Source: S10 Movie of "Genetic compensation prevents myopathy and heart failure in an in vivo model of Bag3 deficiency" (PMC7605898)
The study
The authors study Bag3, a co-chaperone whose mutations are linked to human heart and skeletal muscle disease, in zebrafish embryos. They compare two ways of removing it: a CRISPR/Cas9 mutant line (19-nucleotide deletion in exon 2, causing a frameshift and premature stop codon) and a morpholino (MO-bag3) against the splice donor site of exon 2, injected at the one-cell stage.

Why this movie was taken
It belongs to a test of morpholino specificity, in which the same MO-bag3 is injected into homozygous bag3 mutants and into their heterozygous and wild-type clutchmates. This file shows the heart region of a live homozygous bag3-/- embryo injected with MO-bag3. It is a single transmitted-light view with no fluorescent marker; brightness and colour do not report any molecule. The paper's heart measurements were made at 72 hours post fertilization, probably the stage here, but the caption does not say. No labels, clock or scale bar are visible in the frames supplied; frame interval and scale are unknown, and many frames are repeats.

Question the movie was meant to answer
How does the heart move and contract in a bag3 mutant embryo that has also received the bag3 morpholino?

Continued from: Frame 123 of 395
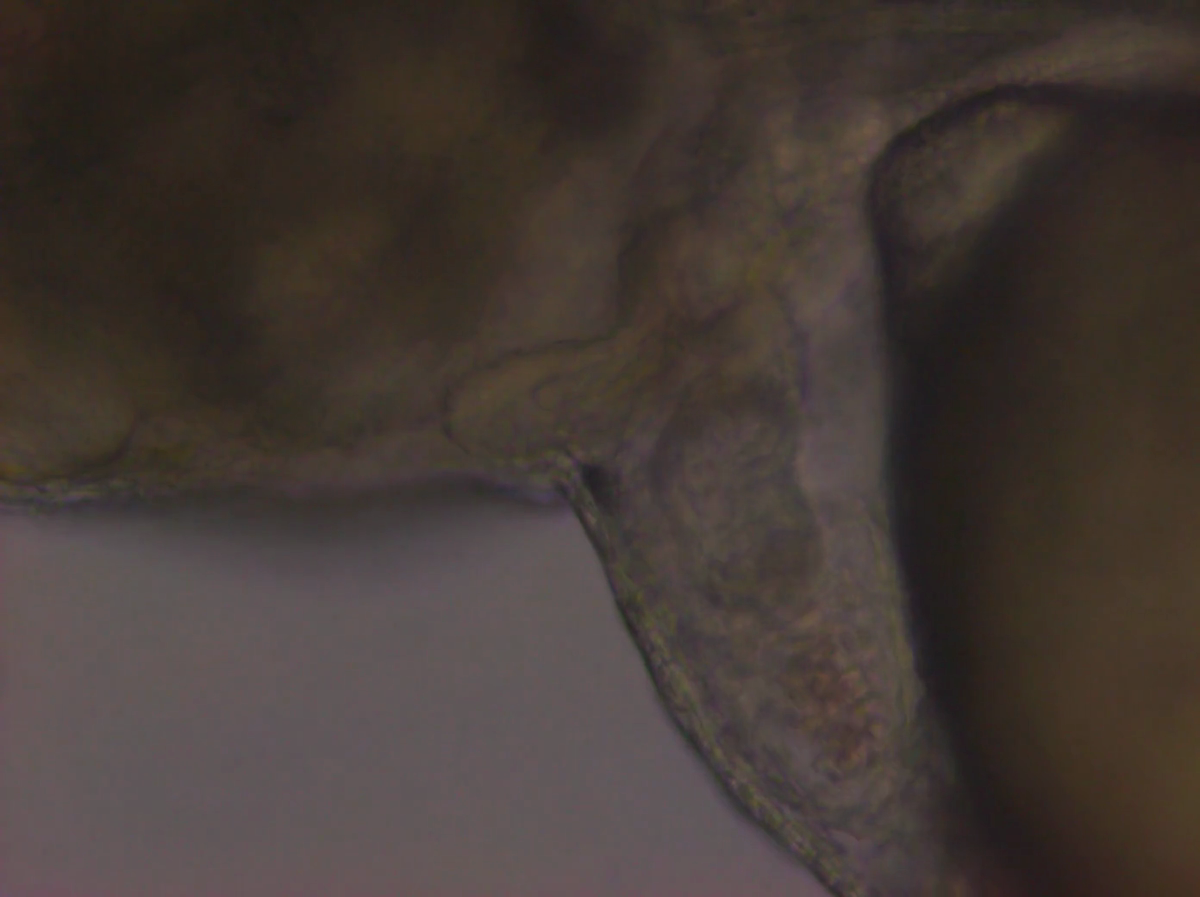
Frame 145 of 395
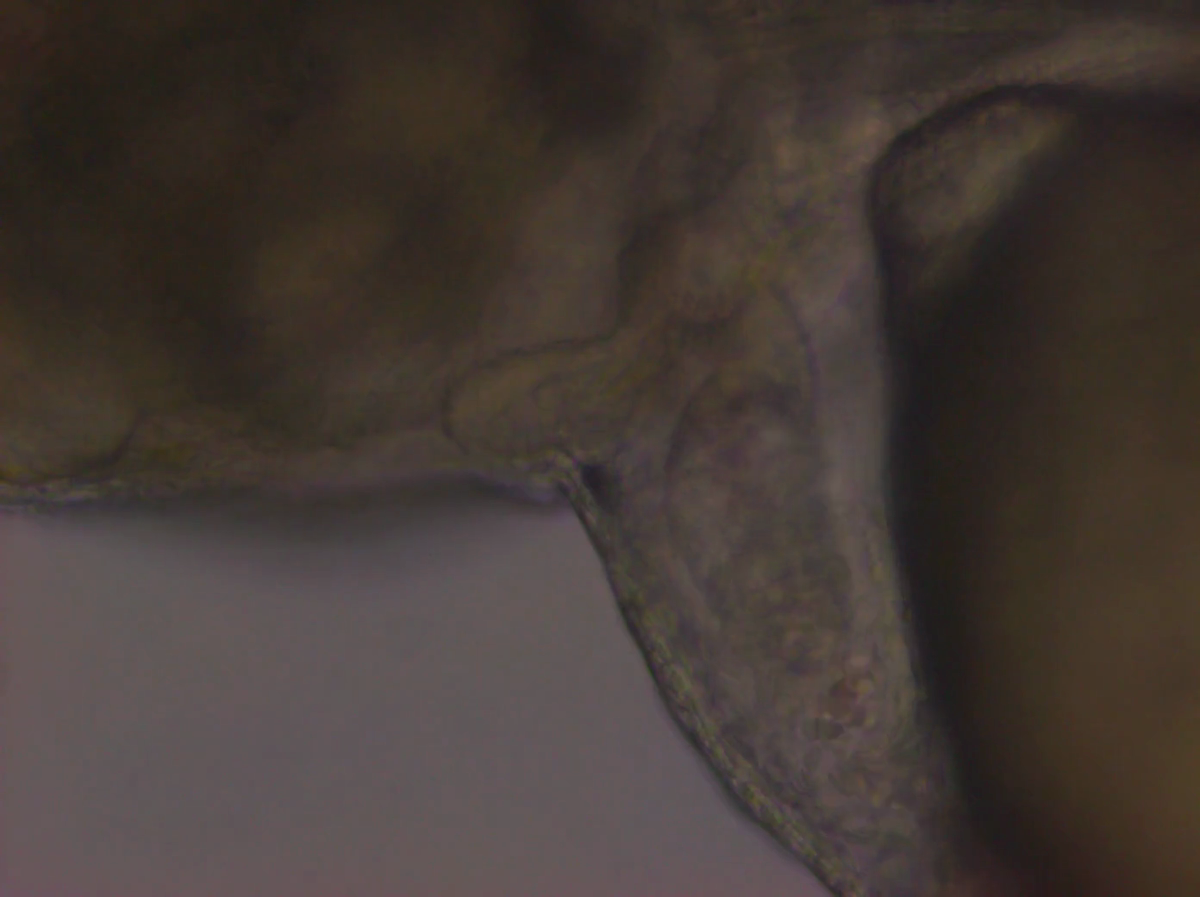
The heart completes another atrial contraction and ventricular filling, and now approaches or just enters the next ventricular systole. The atrium's dense red-cell cluster thins to a few cells as the ventricle bulges toward the yolk and takes on a diffuse blood tint. A compact blood patch then forms in the ventricle's jaw-side part while its ventral end is still a rounded cap; only afterwards does that end lengthen ventrally.

Filling therefore looks regionally staggered: the jaw-side wall probably yields first, and the ventral end follows as its muscle relaxes or as the contracting atrium pulls the atrioventricular junction down. The chamber's tilt through focus could exaggerate this order.

At the end, a small knot of red cells returns beyond the ventricle while it is still long and its blood patch is only beginning to fade. As in the previous cycle, this early return favours venous inflow to a relaxing atrium over strong ventricular backflow. The mutant ventricle still relaxes and refills fully enough to repeat its beat.

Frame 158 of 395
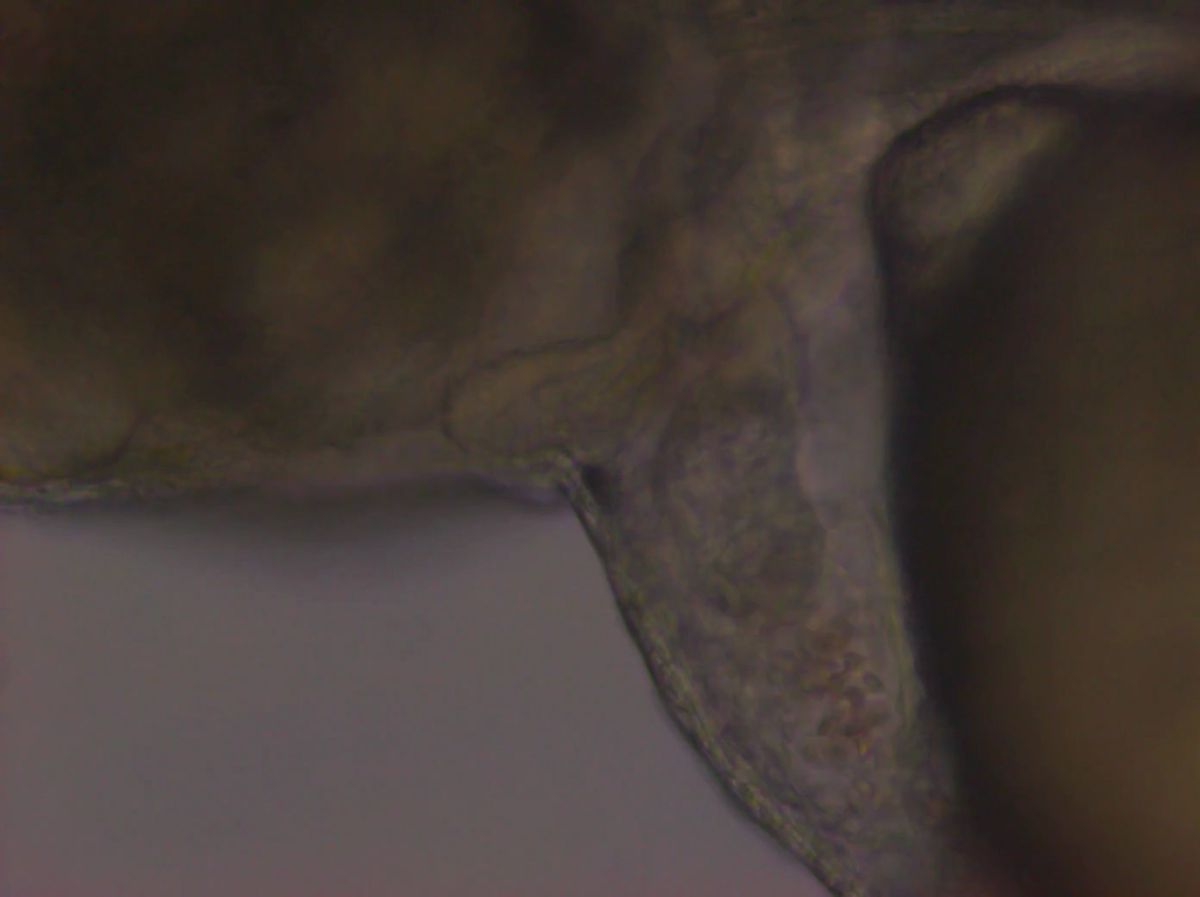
The ventricle now commits to systole as the relaxed atrium takes in blood. In the first step the jaw-side wall draws in while the ventricle's ventral end rounds into a darker cap and the knot of red cells beyond it spreads out; some blood still lingers in the jaw-side part. In the second step that blood fades, the lower yolk-facing wall draws in more strongly, and roughly a dozen red cells crowd the atrium.

Both ends of the ventricle are therefore shortening from the first step, with the jaw-side wall moving farther at first and the lower wall catching up. This coarse view of wall motion does not show where excitation starts: a late-moving wall may simply be pushed outward by blood leaving the part that narrows first.

The pericardial space reopens as a pocket ending on a thin outline beside the yolk, probably the distended atrial wall, which fits venous filling. Atrial cells increase in step with ventricular emptying, however, so some backflow through the atrioventricular canal remains possible.

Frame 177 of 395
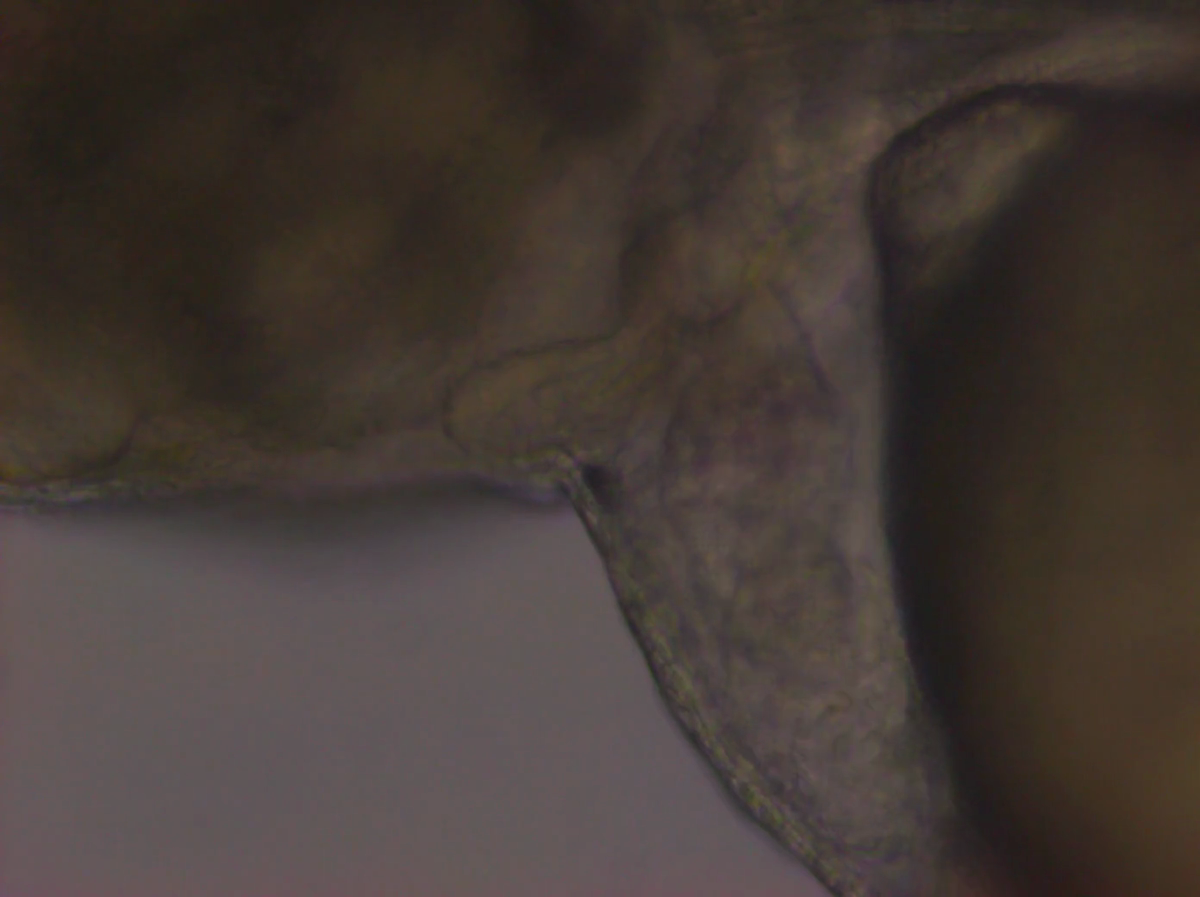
The ventricle finishes its systole, then a full atrial emptying and ventricular filling follow in one abrupt step. First the ventricle's ventral end rounds up and draws toward the jaw, leaving a short, thick-walled, nearly bloodless chamber. Meanwhile the atrial red cells thin from about a dozen to a smaller group nearer the ventricle, and the atrium's venous end clears.

That retreat could be the start of atrial contraction at the venous end, where the zebrafish pacemaker is known to lie, or cells carried out of focus as the atrium distends; the thin atrial wall beside the yolk has not visibly collapsed, so I can't choose.

Then the cells vanish, the ventricle extends far ventrally, the pericardial pocket narrows, and a blood patch reappears in its jaw-side part. Atrial blood has therefore most likely crossed into the ventricle. The jump is too coarse to test the staggered filling I suggested earlier, but the mutant ventricle again relaxes fully after emptying.

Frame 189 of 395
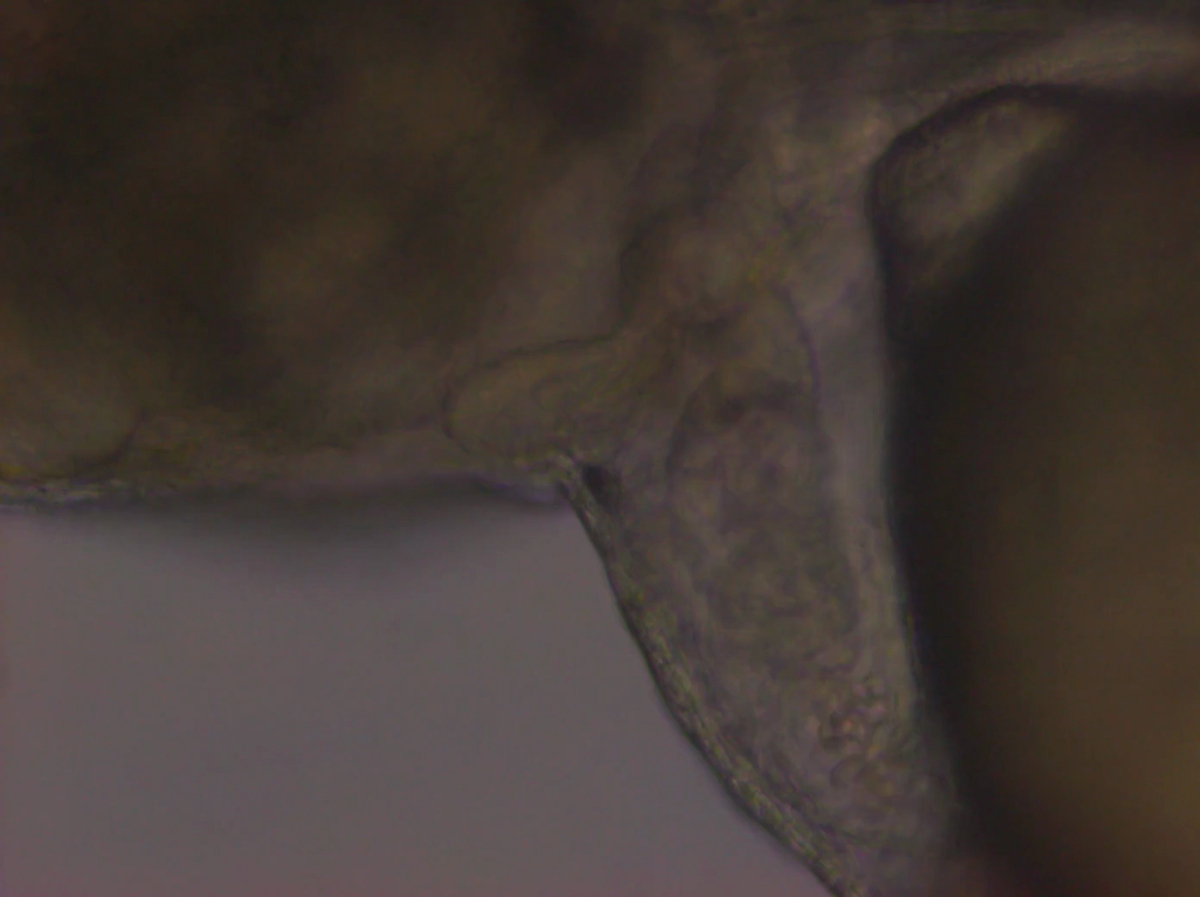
The ventricle finishes filling and begins another systole, while the atrium relaxes and takes in venous blood. A few red cells first appear just beyond the ventricle's ventral end, with a second, blurred reddish group farther out along the yolk, where venous blood should enter. At this point the jaw-side part has narrowed only slightly and still holds its blood patch, while the lower part is still bulging toward the yolk, so filling below overlaps with the first narrowing above. The patch then fades and breaks up, leaving a dark band at the jaw-side end, and the atrial cells thicken into a cluster of about a dozen.

Blood on the venous side so early favours inflow into a relaxing atrium, although the cells nearest the ventricle could include some backflow. The dark band is probably myocardium folding or thickening as the lumen narrows.

The ventral end remains low while the jaw-side part empties, so some blood may be shifting into the lower part before it is ejected. Tilt of the whole chamber could look similar. The mutant's chambers still alternate, but this contraction is not yet complete.

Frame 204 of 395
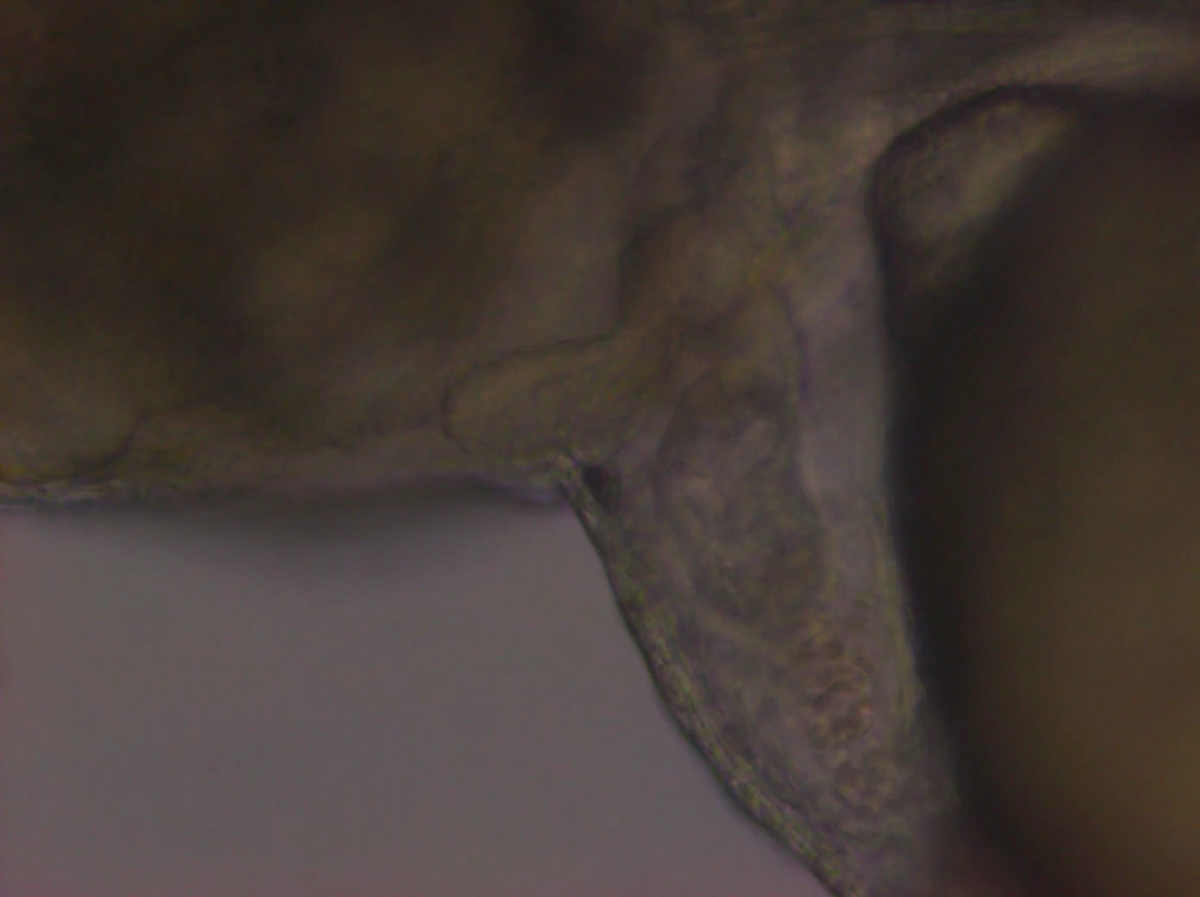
The ventricle carries the systole further, while the atrium continues to take in blood. In the first step its ventral end draws up toward the jaw into a darker, rounded cap, and its yolk-facing wall pulls inward, widening the clear pericardial space. The myocardium there is probably thickening as it shortens. In the second step the ventricle changes little, yet the atrial red cells pack into a denser column reaching almost to the cap.

Because the cells keep gathering during a step with little ventricular shortening, venous inflow into a relaxed atrium explains them better than ejection backward through the atrioventricular canal, though a small leak could contribute.

For the second time the ventral end retracts after the jaw-side part has emptied. This coarse sampling of wall motion cannot reveal the path of excitation, but it shows that the two parts of the chamber do not narrow in unison. The mutant ventricle has again become small and nearly bloodless, although its lower part could still shorten.

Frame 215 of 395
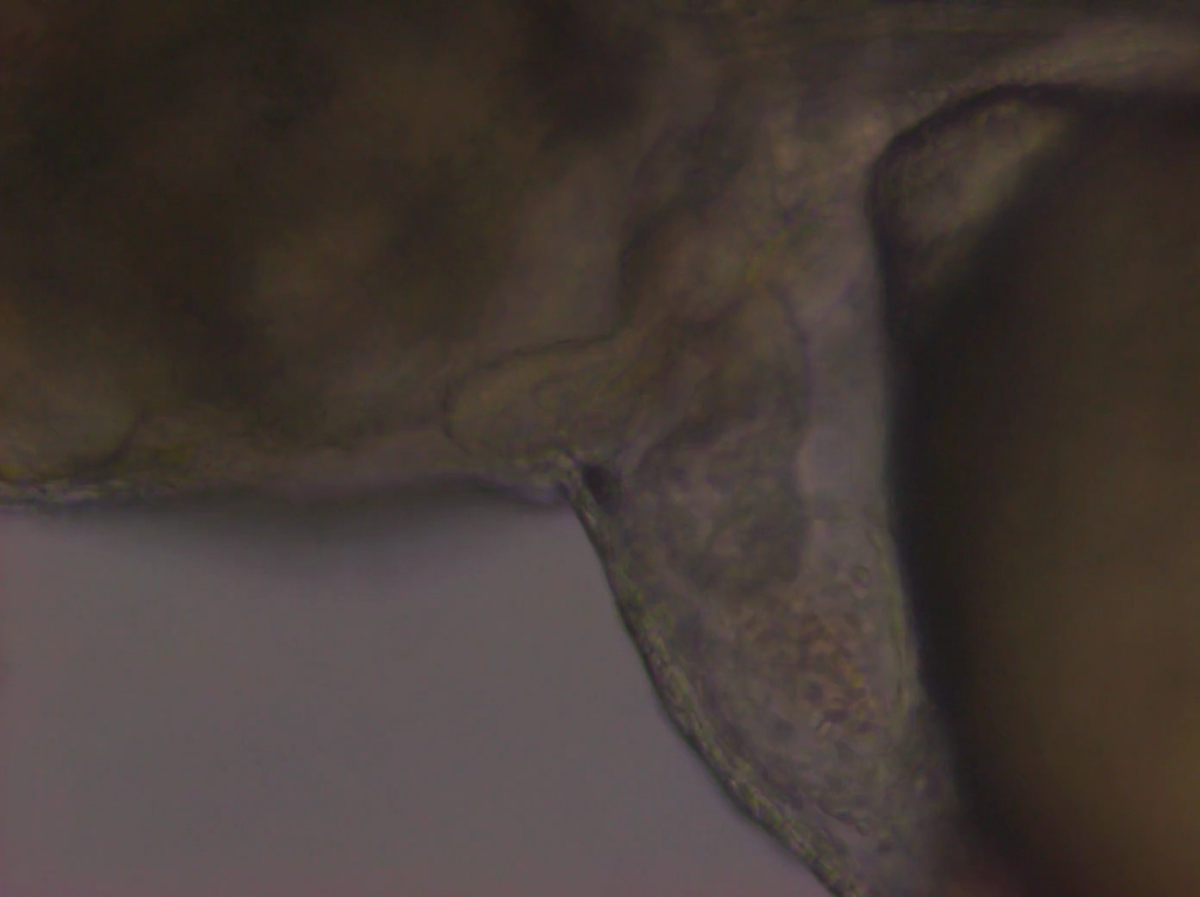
The ventricle shortens further into a rounder, more compact chamber with little visible blood. Its ventral cap rises toward the jaw and its lower yolk-facing wall pulls away from the yolk, while its jaw-side part hardly moves.

Meanwhile, the narrow column of atrial red cells broadens and moves up beneath the cap, with one cell lying separately near the yolk-facing atrial wall, while the venous end loses most of its cells. The atrium is probably near its fullest: the shortening ventricle pulls the atrioventricular junction upward, enlarging the atrium and drawing its blood along. Early atrial contraction from the venous end could also clear that region, but the thin atrial wall beside the yolk stays bowed outward, the cells in the atrium do not obviously decrease and the ventricle has not begun to fill, so I favour distension. The same reading may apply to the similar clearing in the previous beat, although cells were lost from view there.

The later frames barely change and look repeated, so they don't show a prolonged systole.

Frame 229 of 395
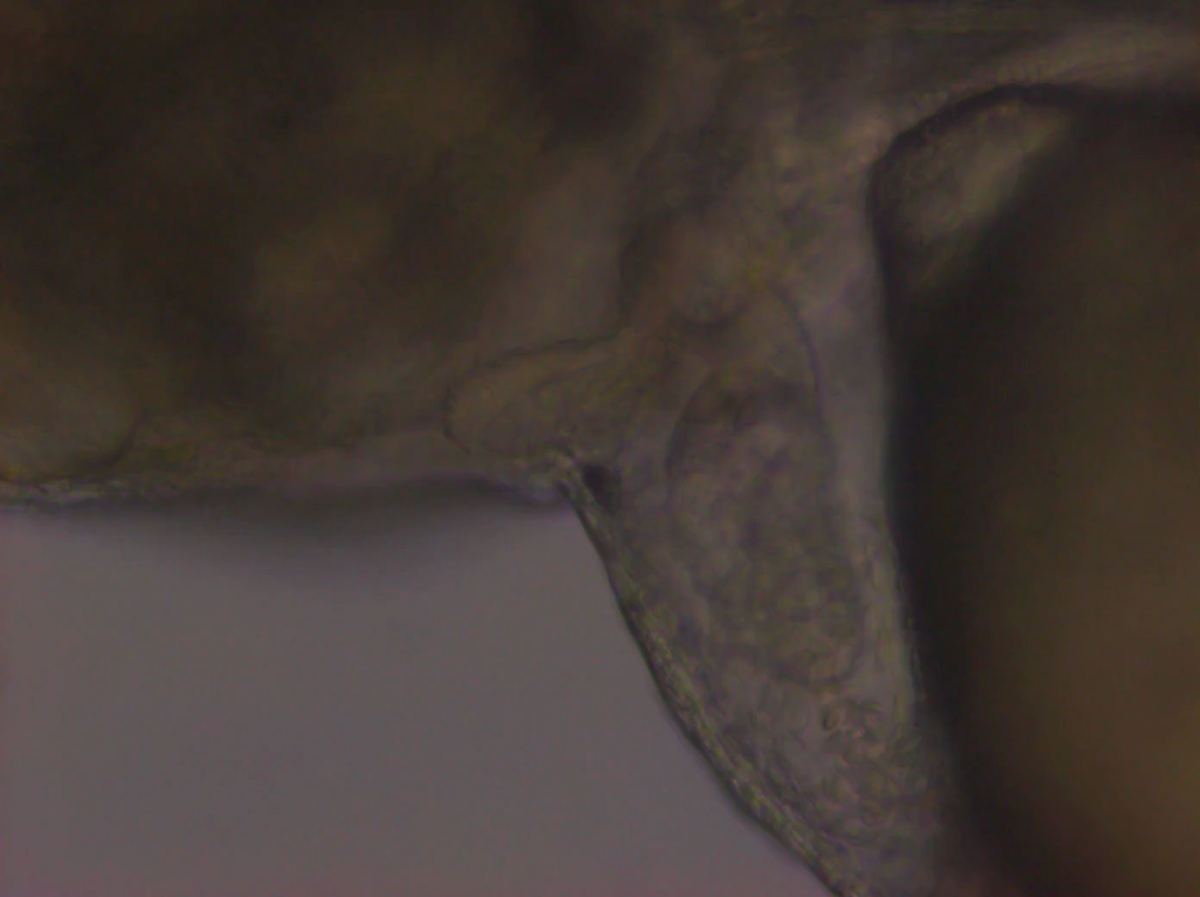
The distended atrium contracts and empties, the ventricle fills, and a new ventricular systole probably begins as blood returns. Nearly all the atrial red cells vanish in one step while the ventricle's jaw-side part bulges toward the yolk and takes on a diffuse blood tint; its ventral end is still a rounded cap. Only in the next step does that end extend ventrally, as the jaw-side blood patch deepens.

This repeats the staggered filling proposed earlier and strengthens it, although tilt through focus remains a possible contributor. The jaw-side myocardium may relax first, with the ventral part lengthening later as it relaxes or as the contracting atrium pulls on the junction.

At the end, the jaw-side part has narrowed and lost most of its blood tint, while the ventral end reaches its lowest position and a few red cells appear beyond it. The ventral part thus seems to lag in both filling and emptying, but some jaw-side blood may simply have spread within the lengthening ventricle. The early atrial return again favours venous inflow, with slight backflow not excluded.

